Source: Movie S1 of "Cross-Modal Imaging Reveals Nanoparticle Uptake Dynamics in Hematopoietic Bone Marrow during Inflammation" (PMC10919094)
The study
The authors inject mice intravenously with fluorescent cross-linked iron oxide nanoparticles (CLIO-AF647, about 77 nm) and follow them in muscle and bone marrow by MRI, fluorescence imaging and microscopy. They compare healthy mice, mice given lipopolysaccharide (LPS) in a thigh muscle, and diabetic mice (streptozotocin) also given LPS.

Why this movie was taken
It is the healthy control at the early time point, 10 min after nanoparticle injection; matching movies show the other groups and day 2. Intravital confocal microscopy of the skull marrow (calvaria) in a live Cx3cr1 GFP/+ mouse. Green: GFP in Cx3cr1-expressing cells, which the authors call monocytes. Red: blood vessels, labelled with anti-CD31. White: CLIO-AF647. Single panel, 34 frames. The printed clock runs from 00:00 to 04:32, probably min:s (about 8 s per frame); the methods give 1.89 frames per second, which does not match. Scale bar 50 µm. The file carries no caption, so the group is not certain.

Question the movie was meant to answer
Where are the nanoparticles relative to vessels and green cells, and how, if at all, do they move?

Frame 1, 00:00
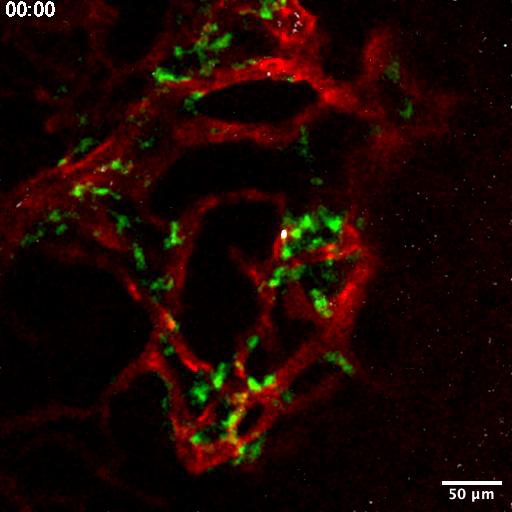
The skull marrow is a blood-forming tissue threaded by thin-walled sinusoids, where newly made leukocytes enter the blood and where endothelium and phagocytes are known to clear circulating particles. Here anti-CD31 outlines a branching, looping vessel network around unlabelled spaces, which could hold other marrow cells, fat or bone. Cx3cr1-GFP marks cells the authors call monocytes, though this reporter is also active in some macrophages and dendritic cells. These cells crowd along the vessels and between branches, some rounded and others elongated. Where GFP and CD31 overlap, a single optical plane cannot tell whether a cell is inside the vessel, in its wall or pressed against it.

The movie asks whether CLIO, about 10 minutes after injection, is flowing, stuck to endothelium or already inside cells. In this frame the vessels show no obvious continuous filling with CLIO, so freely circulating particles may be too dilute to detect at this display setting. One compact deposit, several micrometres across, sits at a vessel edge beside a dense GFP-positive cluster. It is far larger than a 77 nm particle, so it is probably many particles gathered in or on a cell, or an aggregate. Smaller spots group within a CD31-bordered vessel segment. The isolated specks over vessel-free areas are probably detector noise. Motion cannot yet be judged.

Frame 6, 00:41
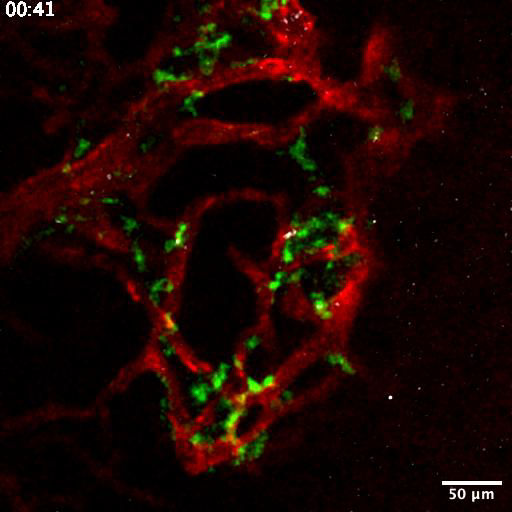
A GFP cell in the left vessel is probably gathering CLIO. At 00:08 a bright CLIO spot lies beyond the cell's outer end, about 14 µm from its centre; at 00:16 the spot stretches toward the cell's edge, at 00:24 CLIO overlaps the cell itself, and by 00:33 the spot is about 3 µm nearer while the cell has not moved. Capture by a cell process would fit, though one plane cannot show whether the particles were bound or swallowed. An elongated GFP cell beside the central vessel loop also carries CLIO in every frame from 00:08, suggesting binding or early uptake.

The compact deposit beside the dense GFP cluster stays at the vessel edge through 00:33, so it is not drifting freely in blood; endothelial or phagocyte capture, or a lodged aggregate, would all fit. At 00:41 it looks split and drawn out, but GFP cells on the left and in the cluster jump 5–10 µm in the same step while CD31 holds, and the left-vessel CLIO spot jumps with them. Body motion during the GFP and CLIO scan explains this better than breakup. Spots in the upper vessels change position, which fits particles carried by blood.

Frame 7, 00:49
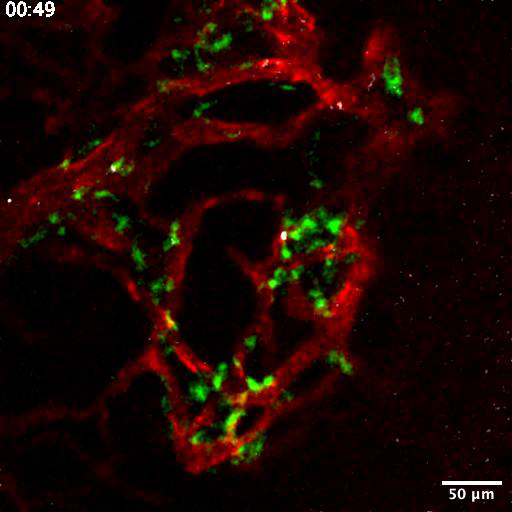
The left-vessel GFP cell now has its CLIO against its body: the spot is about 7.5 µm from the cell's centre, against 14 µm at 00:08, and the cell itself has moved less than 2 µm. An approach of some 6–7 µm in 40 s along the cell's own axis fits a process drawing in captured particles, though material settling against a passive cell is possible.

The compact deposit is a single bright body again beside the dense GFP cluster, which regains its fuller outline. This reversal supports the reading that its split shape was not real breakup, though capture by endothelium, capture by a phagocyte and a lodged aggregate remain open.

In the upper vessels the CLIO pattern has changed, with a spot at the junction and short streaks nearby, as expected if particles or particle-bearing cells pass with blood. GFP cells on the upper right jump 8–10 µm and brighten while the lower network barely changes, so the motion affects only part of the image. The large GFP cell in the unlabelled space breaks up and the faint CLIO-spotted GFP cell on the right drops from its site in the same step, so neither need have migrated or been carried off.

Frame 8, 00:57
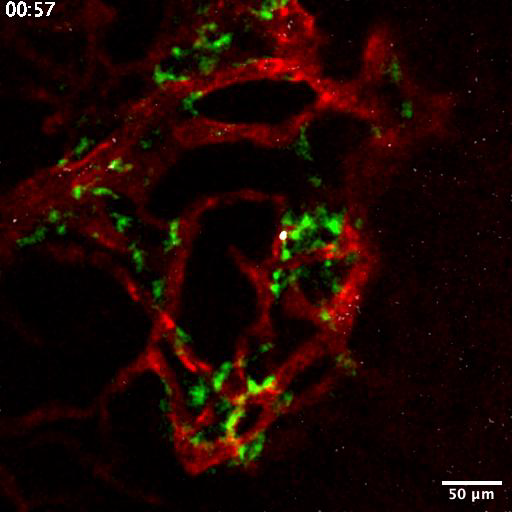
The marrow keeps its large CLIO deposit while the smaller signals turn over within one 8 s step. The deposit stays at the vessel edge beside the GFP cluster, looking slightly rounder, a change too small to show that it is gathering more particles. The left-vessel GFP cell keeps its CLIO spot at the same distance from its centre as at 00:49, consistent with binding or early uptake. The bright spot at the upper vessel junction and the streak near the right-hand GFP cell are gone, and fine spots now dot the right arm of the lower vessel loop and the left vessel. Particles passing in blood or held only briefly at the wall would do this, though single detections near noise level prove neither.

Upper-right GFP cells return to their places, while the GFP cell inside the right arm jumps about 12 µm and the elongated cell outside it about 6 µm, with the CD31-labelled vessels still. That is too fast for crawling, so body motion has now caught a different part of the GFP scan. GFP signal also partly returns in the unlabelled space, so that cell had probably not left.

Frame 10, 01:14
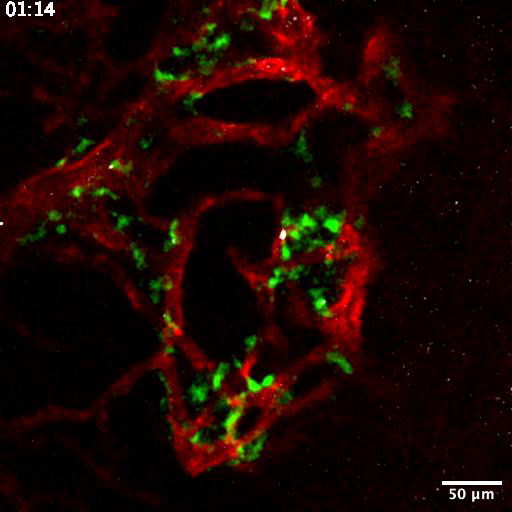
The marrow keeps CLIO on a few cells and wall sites while the finer signals continue to turn over. The large deposit stays at the vessel edge beside the GFP cluster, and the left-vessel GFP cell still carries its CLIO spot, brighter at 01:06 and weaker at 01:14 but at an unchanged distance from the cell's centre. Persistence over several frames favours binding or uptake over chance overlap with passing particles. The fine spots on the right arm of the lower loop are gone by 01:06, so they were not firmly held in this plane.

The GFP cells that jumped at 00:57, one at the inner edge of the right arm and an elongated one outside it, are back in place by 01:06, as after a brief body movement. The right-arm cell overlaps a CLIO spot at 01:14. At 01:14 the CD31-labelled branch descending from the central loop fades and the right arm shifts by about 3 µm while GFP cells hold, so motion or a small depth shift now affects CD31 instead. The faint GFP cell on the right that dropped from view at 00:49 is again at its site with a faint CLIO spot at 01:06, so it had not been carried off.

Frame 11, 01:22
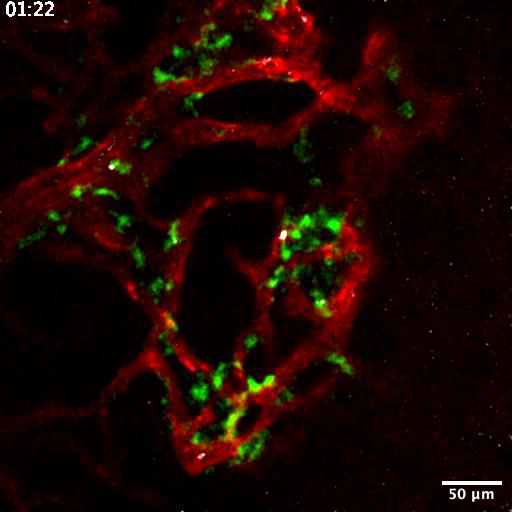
The marrow's blood-borne CLIO now appears at a new site: a compact spot lies within the CD31-labelled vessel at the lowest tip of the network, where none was visible 8 s earlier. It overlaps no obvious GFP cell, so it could be a passing cluster, CLIO on an unlabelled cell, or a fresh arrest at the endothelium; only persistence would favour arrest. A short, fine streak along the left vessel fits material moving with blood during the scan, though its speed cannot be read.

CLIO on cells is steadier. The left-vessel GFP cell's spot is brighter and rounder again, the GFP cell inside the right arm keeps its signal, now as two adjoining spots, and the large deposit has not moved. Binding or early uptake remains likely, but these brightness changes do not show accumulation, because the CD31-labelled branch below the central loop also returns, consistent with another small depth shift.

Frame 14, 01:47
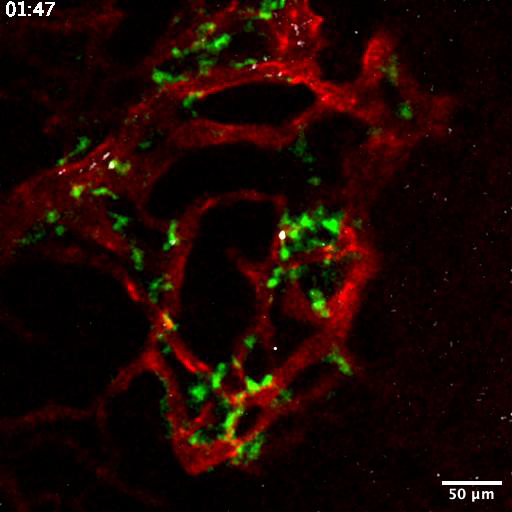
The marrow now separates more clearly into moving and held CLIO. The spot in the vessel at the lowest tip is gone by 01:30 while the vessel wall looks much the same, so it was probably passing rather than firmly arrested. In the left vessel, CLIO appears at a different site in each frame, and by 01:47 several spots and slanted streaks line up along its axis, as expected for material carried by blood during a slow scan. They could be several clusters or CLIO-bearing cells, or one object recorded repeatedly if each frame averages several scans. Spots in the upper vessels also rearrange, but one point on the upper edge of the upper branch carries CLIO again at 01:39 and 01:47, as at 01:22.

Beside this traffic, the left-vessel GFP cell, the central-loop cell and the large deposit keep their CLIO, strengthening the case for binding or early uptake. The right-arm GFP cell shows CLIO at 01:39 but only weakly at 01:47.

At 01:39 GFP cells outside the lowest tip jump about 11 µm and look ragged while the vessel there holds its outline; they are back by 01:47, so body motion is likelier than crawling.

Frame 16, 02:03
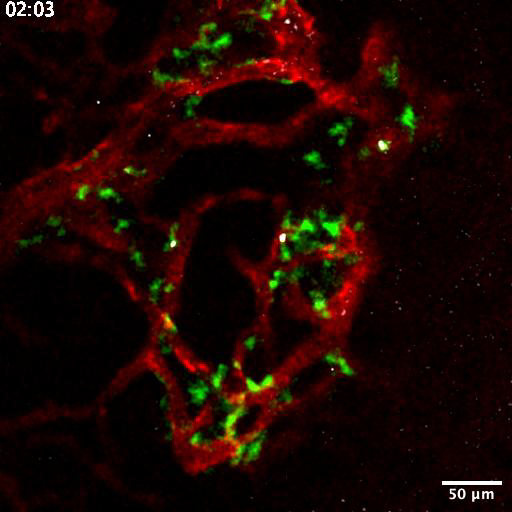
The marrow's CLIO-bearing cells are probably displaced by body motion together with their CLIO, rather than taking up particles suddenly or being swept along by flow. At 02:03 the left-vessel GFP cell and its CLIO spot both sit about 12 µm from their 01:55 place, with the spot still at the same end of the cell, while CD31-labelled vessels do not move. Neighbouring GFP cells shift in the same general direction by smaller amounts. That is too far for crawling in 8 s, and the unchanged pairing supports attachment, although both signals may simply share one scan.

On the right, a bright CLIO spot overlaps a compact GFP cell about 13 µm from where a faint GFP cell lay at 01:55, in the same direction of displacement. It is probably that cell brought into better focus, and it may be the CLIO-spotted cell seen dimly earlier, though arrival with blood cannot be excluded. GFP cells in the unlabelled space jump and brighten too.

The spots lined along the left vessel had gone by 01:55, as transit predicts. The large deposit and the elongated central-loop cell's spot, now brighter, remain, and the point on the upper branch shows CLIO again in both frames.

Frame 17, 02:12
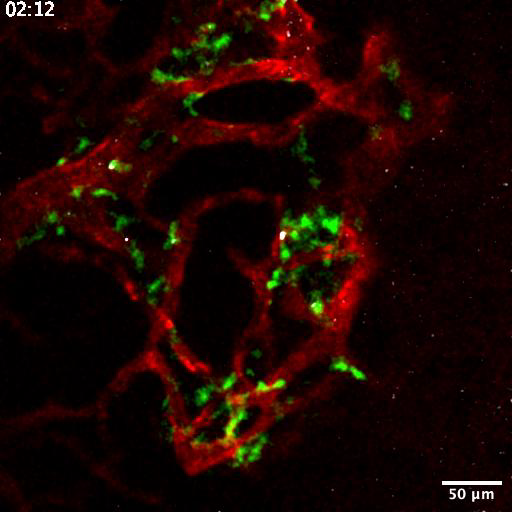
The marrow's upper CLIO-bearing cells return to their earlier places, so they had stayed attached while the tissue moved. The left-vessel GFP cell is back within 1 µm of its 01:55 position with its bright CLIO spot at the same end, which supports firm holding. On the right the bright CLIO-loaded cell is replaced by the faint GFP cell at its old site, more likely the same cell out of best focus than one that left with blood. GFP cells in the unlabelled space return in the same step.

The movement now shows in the lower network instead: the elongated GFP cell outside the right arm jumps about 13 µm, and GFP cells below the central loop shift and change outline, while the CD31-labelled vessels stay put. This is too fast and too coordinated for crawling leukocytes, so breathing or another body movement probably caught this part of the GFP scan, with a change of depth.

The GFP cell inside the right arm again carries a small CLIO spot, making binding or uptake there more plausible. The elongated central-loop cell's CLIO dims without disappearing, which need not mean release. The large deposit remains held at the vessel edge.

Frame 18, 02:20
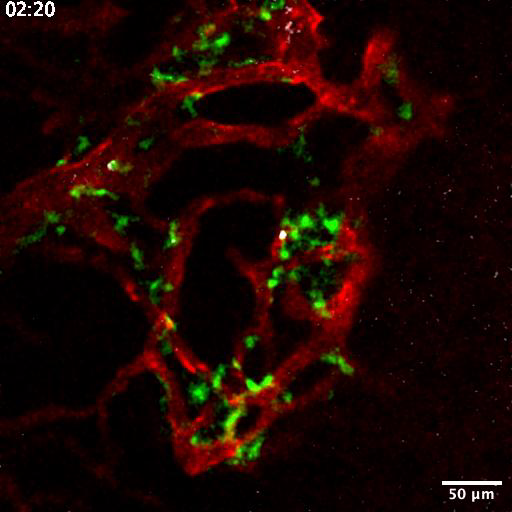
The marrow's lower GFP cells come back to place, so their displacement at 02:12 was a brief body movement and not migration. The elongated cell outside the right arm returns by about 13 µm to where it lay before 02:12, and the cells below the central loop regain their outlines, all within 8 s. Leukocytes cannot crawl that far so fast, still less out and back together, and the CD31-labelled vessels did not move in either step. No GFP cell in this region has visibly changed its position relative to the vessels.

The large deposit, the left-vessel GFP cell's spot and the central-loop cell's spot all persist, further supporting held CLIO. The isolated spot lower in the left vessel is gone, and spots in the upper trunk form a new irregular group, consistent with transit or brief wall contact. The GFP cell inside the right arm stays bright but its CLIO is again near the detection limit. A small spot that comes and goes on a cell that stays in view could reflect weak signal as readily as release.

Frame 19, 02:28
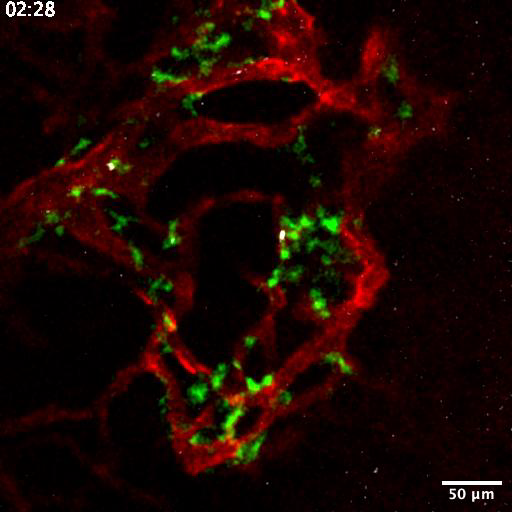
The marrow vessels probably have not remodelled here; motion during the scan has redrawn part of the CD31 signal. The branch below the central loop shifts by roughly 8–12 µm, the right arm's outer edge bulges outward by about 11 µm and the CD31 strand beneath the dense GFP cluster drops out, while neighbouring GFP cells, the large CLIO deposit and the lowest vessels barely move. Endothelium cannot rebuild this quickly, and real dilation of the arm would not explain the shifted branch. If CD31 is scanned separately from GFP and CLIO, a breath could distort it alone, just as GFP cells were displaced without CD31 at 02:03 and 02:12. CLIO or GFP overlap with a vessel wall in a single frame is therefore weaker evidence of position, whereas CLIO overlap with GFP is less affected.

CLIO stays held in the large deposit and at the left-vessel and central-loop GFP cells, with no clear growth. The irregular group in the upper trunk disperses and a short streak appears farther along the upper branch, consistent with transit, though not provably the same material.

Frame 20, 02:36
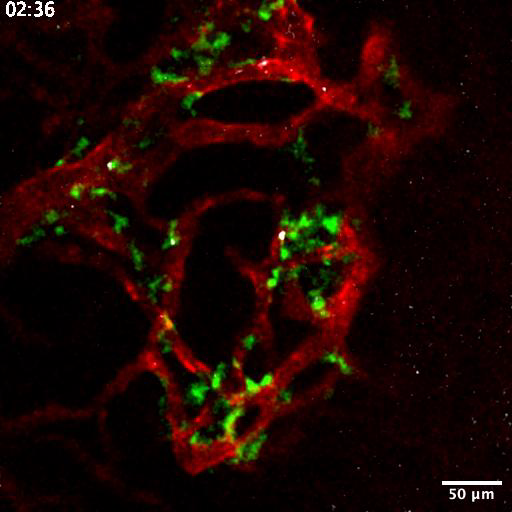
The marrow vessels swing back within 8 s, supporting the view that the 02:28 bulge was motion rather than remodelling or dilation. The branch below the central loop and the outer edge of the right arm both return by about 10 µm, while neighbouring GFP cells barely move. That mismatch fits CD31 and GFP being scanned at different moments of a breath or other body movement. The CD31-labelled strand beneath the dense GFP cluster, which dropped out at 02:28, is back where it lay at 02:20, so it is an existing vessel restored to view and not a new sprout.

CLIO stays held in the large deposit and on the left-vessel and central-loop GFP cells, despite the vessel redrawing. The GFP cell inside the right arm shows a CLIO spot again, so repeated binding or uptake there is plausible. In the upper branch, CLIO brightens at the same point on its upper edge that lit up repeatedly between 01:22 and 02:03, which suggests a retained deposit on the wall or a place where passing material repeatedly enters the plane. Another spot appears at the vessel junction, consistent with transit or brief wall contact.

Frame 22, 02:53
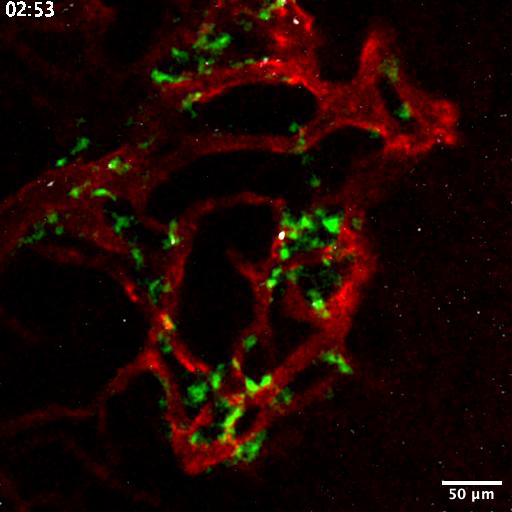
The marrow's upper vessels probably come into view at a displaced position and a different depth rather than growing or dilating. Between 02:45 and 02:53, CD31 brightens and sharpens around the upper-right branches, and the lower border of the upper loop shifts by about 11 µm, while the lower network barely changes. GFP cells on the upper right and along the left vessel hold their positions, so this again looks like body motion during the CD31 scan alone, as at 02:28. Two GFP cells on the upper right now appear to border a narrow CD31-poor gap between branches, but with the vessels displaced relative to the cells, a perivascular position cannot be inferred from this frame.

The large CLIO deposit stays put. The left-vessel GFP cell's spot is bright through 02:45 but weak at 02:53 though its GFP is intact, and the central-loop cell's also dims somewhat; fluctuation of small spots near the edge of the plane, or partial release, could do this. Meanwhile the junction spot disappears, and a CLIO spot appears farther along the left vessel and a compact one in the upper trunk, consistent with continuing transit.

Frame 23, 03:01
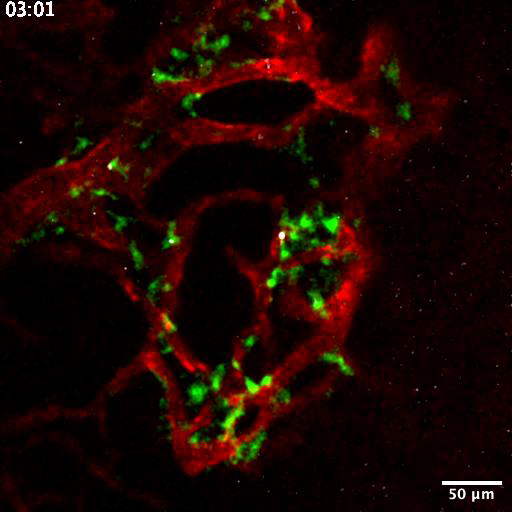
The marrow's held CLIO recovers at the same cells, so the dimming at 02:53 was probably not release. The left-vessel GFP cell again carries a bright spot and the central-loop cell a compact one, both at their earlier sites, while the large deposit stays at the vessel edge. Repeated recovery at the same cells favours firm binding or uptake over chance overlap with passing particles.

The upper-right vessels fade and the lower border of the upper loop moves back by about 11 µm, reversing the previous step as a body movement during the CD31 scan would; regression or constriction need not be invoked. The two GFP cells there hold their positions throughout, while the CD31 around their gap weakens, so their relation to the vessel wall remains open.

The spot in the left vessel and the compact spot in the upper trunk have gone, consistent with transit. The weak spots in the upper branch include one at its recurring upper-edge point, which would suit a small held deposit; those at the lower border of the loop are too faint to call arrest.

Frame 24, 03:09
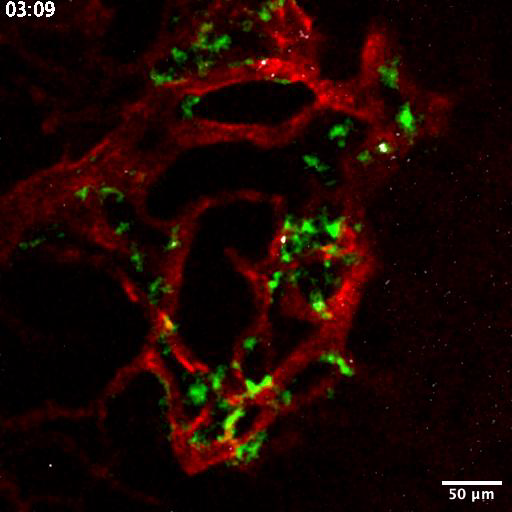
The marrow's upper GFP cells are displaced again, and their CLIO goes with them. On the right a bright CLIO spot overlaps a compact GFP cell about 15 µm from the faint cell's site at 03:01, almost exactly where the loaded cell stood at 02:03. In the left vessel the GFP cell fades to a remnant about 15 µm away in the same general direction, with a trace of CLIO beside it. GFP cells in the unlabelled space jump and brighten while CD31-labelled vessels hold. A recurring body movement that also changes depth fits better than fresh uptake, and my suggestion at 02:03 that the loaded cell might have arrived with blood now looks less likely, although its identity cannot be proved across the gaps.

The dense cluster moves by about 3–4 µm with its CLIO deposit, which looks about 40% smaller for this frame, as partial loss of focus would cause. The central-loop cell's spot dims as its GFP shifts too. CLIO brightens at the recurring point on the upper branch, and other spots scatter through the trunk, consistent with transit or brief wall contact.

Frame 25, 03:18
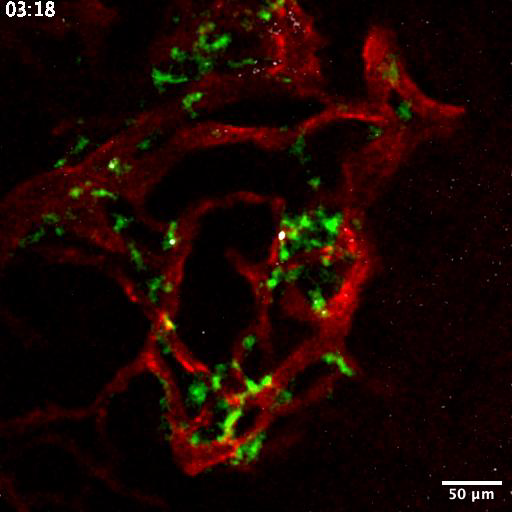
The marrow's CLIO-bearing cells swap back: the left-vessel GFP cell and its CLIO spot reappear together at their usual place, while the loaded cell on the right gives way to the faint GFP cell at its old site. This completes a second out-and-back cycle, after 02:03–02:12, so a recurring body movement explains it better than uptake or departure in blood. The central-loop cell's spot brightens again and the large deposit regains its size at the vessel edge, strengthening the case for held CLIO.

The upper loop's vessel-free space looks flatter as its upper border fades and blurs, while the upper-right branches sharpen and shift by several micrometres. GFP cells there and the lower network do not move, so motion during the CD31 scan, with a change of depth, is more likely than dilation or remodelling. The CD31-poor gap seen at 02:53 returns for the same reason; whether the GFP cells beside it are perivascular cannot be judged while vessels and cells are out of register.

In the upper branch and trunk, CLIO now forms a string and a loose group of fine spots, consistent with continuing transit or brief wall contact.

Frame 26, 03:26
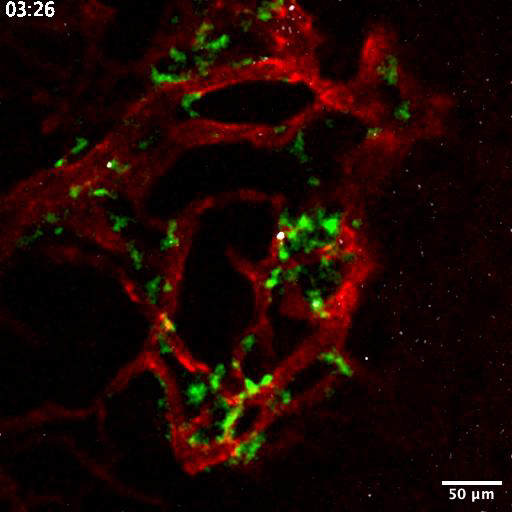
The marrow's upper vessels return to their earlier outline within 8 s, so the change at 03:18 was not lasting remodelling. The vessel-free space regains its former shape as its upper CD31 border sharpens and the upper-right branches blur, as a reversing body movement would produce. The curved GFP cell at the left end of this space, which has held its place through these steps, again lies along the CD31 edge, suggesting a position on the outer vessel face, though one plane cannot prove it.

CLIO stays in the large deposit and on the left-vessel GFP cell, and a clearer spot returns on the cell inside the right arm. The central-loop cell's spot nearly vanishes while most of its GFP remains. Release is possible, but a small deposit can leave the plane before the whole cell does, so loss of a spot from a visible cell cannot by itself separate the two.

The CLIO string in the upper branch mostly clears and a brighter spot appears in the trunk, consistent with transit or brief wall contact.

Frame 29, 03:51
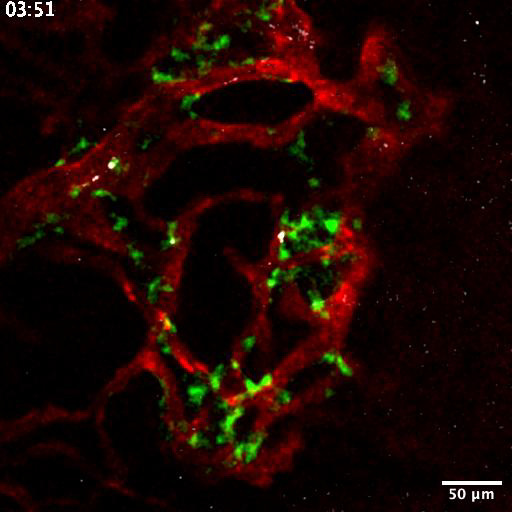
The marrow keeps CLIO at its established sites, and the central-loop cell's spot is back at its lower end by 03:34, so the near loss at 03:26 was probably not release. At 03:34 the CLIO-loaded GFP cell appears on the right for the third time, about 10 µm from the faint cell's site and less heavily covered with CLIO, while upper-right GFP cells jump by 10–13 µm and the left-vessel GFP cell and its spot fade and shift by about 4 µm. All this reverses by 03:42 with CD31 unmoved, repeating the earlier body movement. The left-vessel spot then brightens at its old place, and the large deposit stays at the vessel edge.

The vessels at the lowest tip appear swept sideways by tens of micrometres in the last 8 s, yet GFP cells there stay nearly in place. Endothelium cannot remodel that fast, so body motion during the CD31 scan, perhaps with a depth change, fits better.

Blood-borne CLIO probably accounts for a new slanted row in the left vessel, a scattered group in the upper trunk and fine spots shifting within the right arm, though brief wall contact remains possible. CLIO at the recurring upper-branch point is bright at 03:42.

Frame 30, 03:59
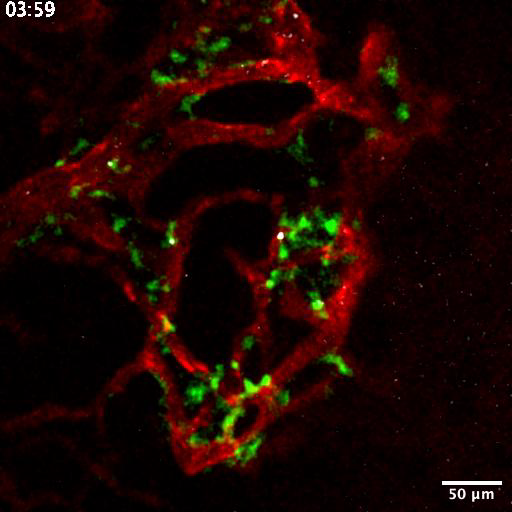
The marrow's lowest vessels are back in their V-shaped outline within 8 s, so the sideways sweep at 03:51 was body motion during the CD31 scan, not remodelling. GFP cells there stayed almost in place through both steps. With the vessel redrawn, one elongated GFP cell again lies along the edge of the small vessel-free space, and a group sits against the outer side of the tip. Both would suit perivascular or wall-associated cells, though one plane cannot exclude cells inside the vessel.

CLIO remains held at its established sites. The large deposit is compact at the vessel edge, and the central-loop cell's spot is brighter while the left-vessel cell's is smaller, differences within earlier fluctuation. The GFP cell inside the right arm regains a pale CLIO spot, making repeated binding or uptake there more plausible.

The slanted row in the left vessel has cleared, and the scattered group in the upper trunk has rearranged into fewer spots, consistent with transit in blood.

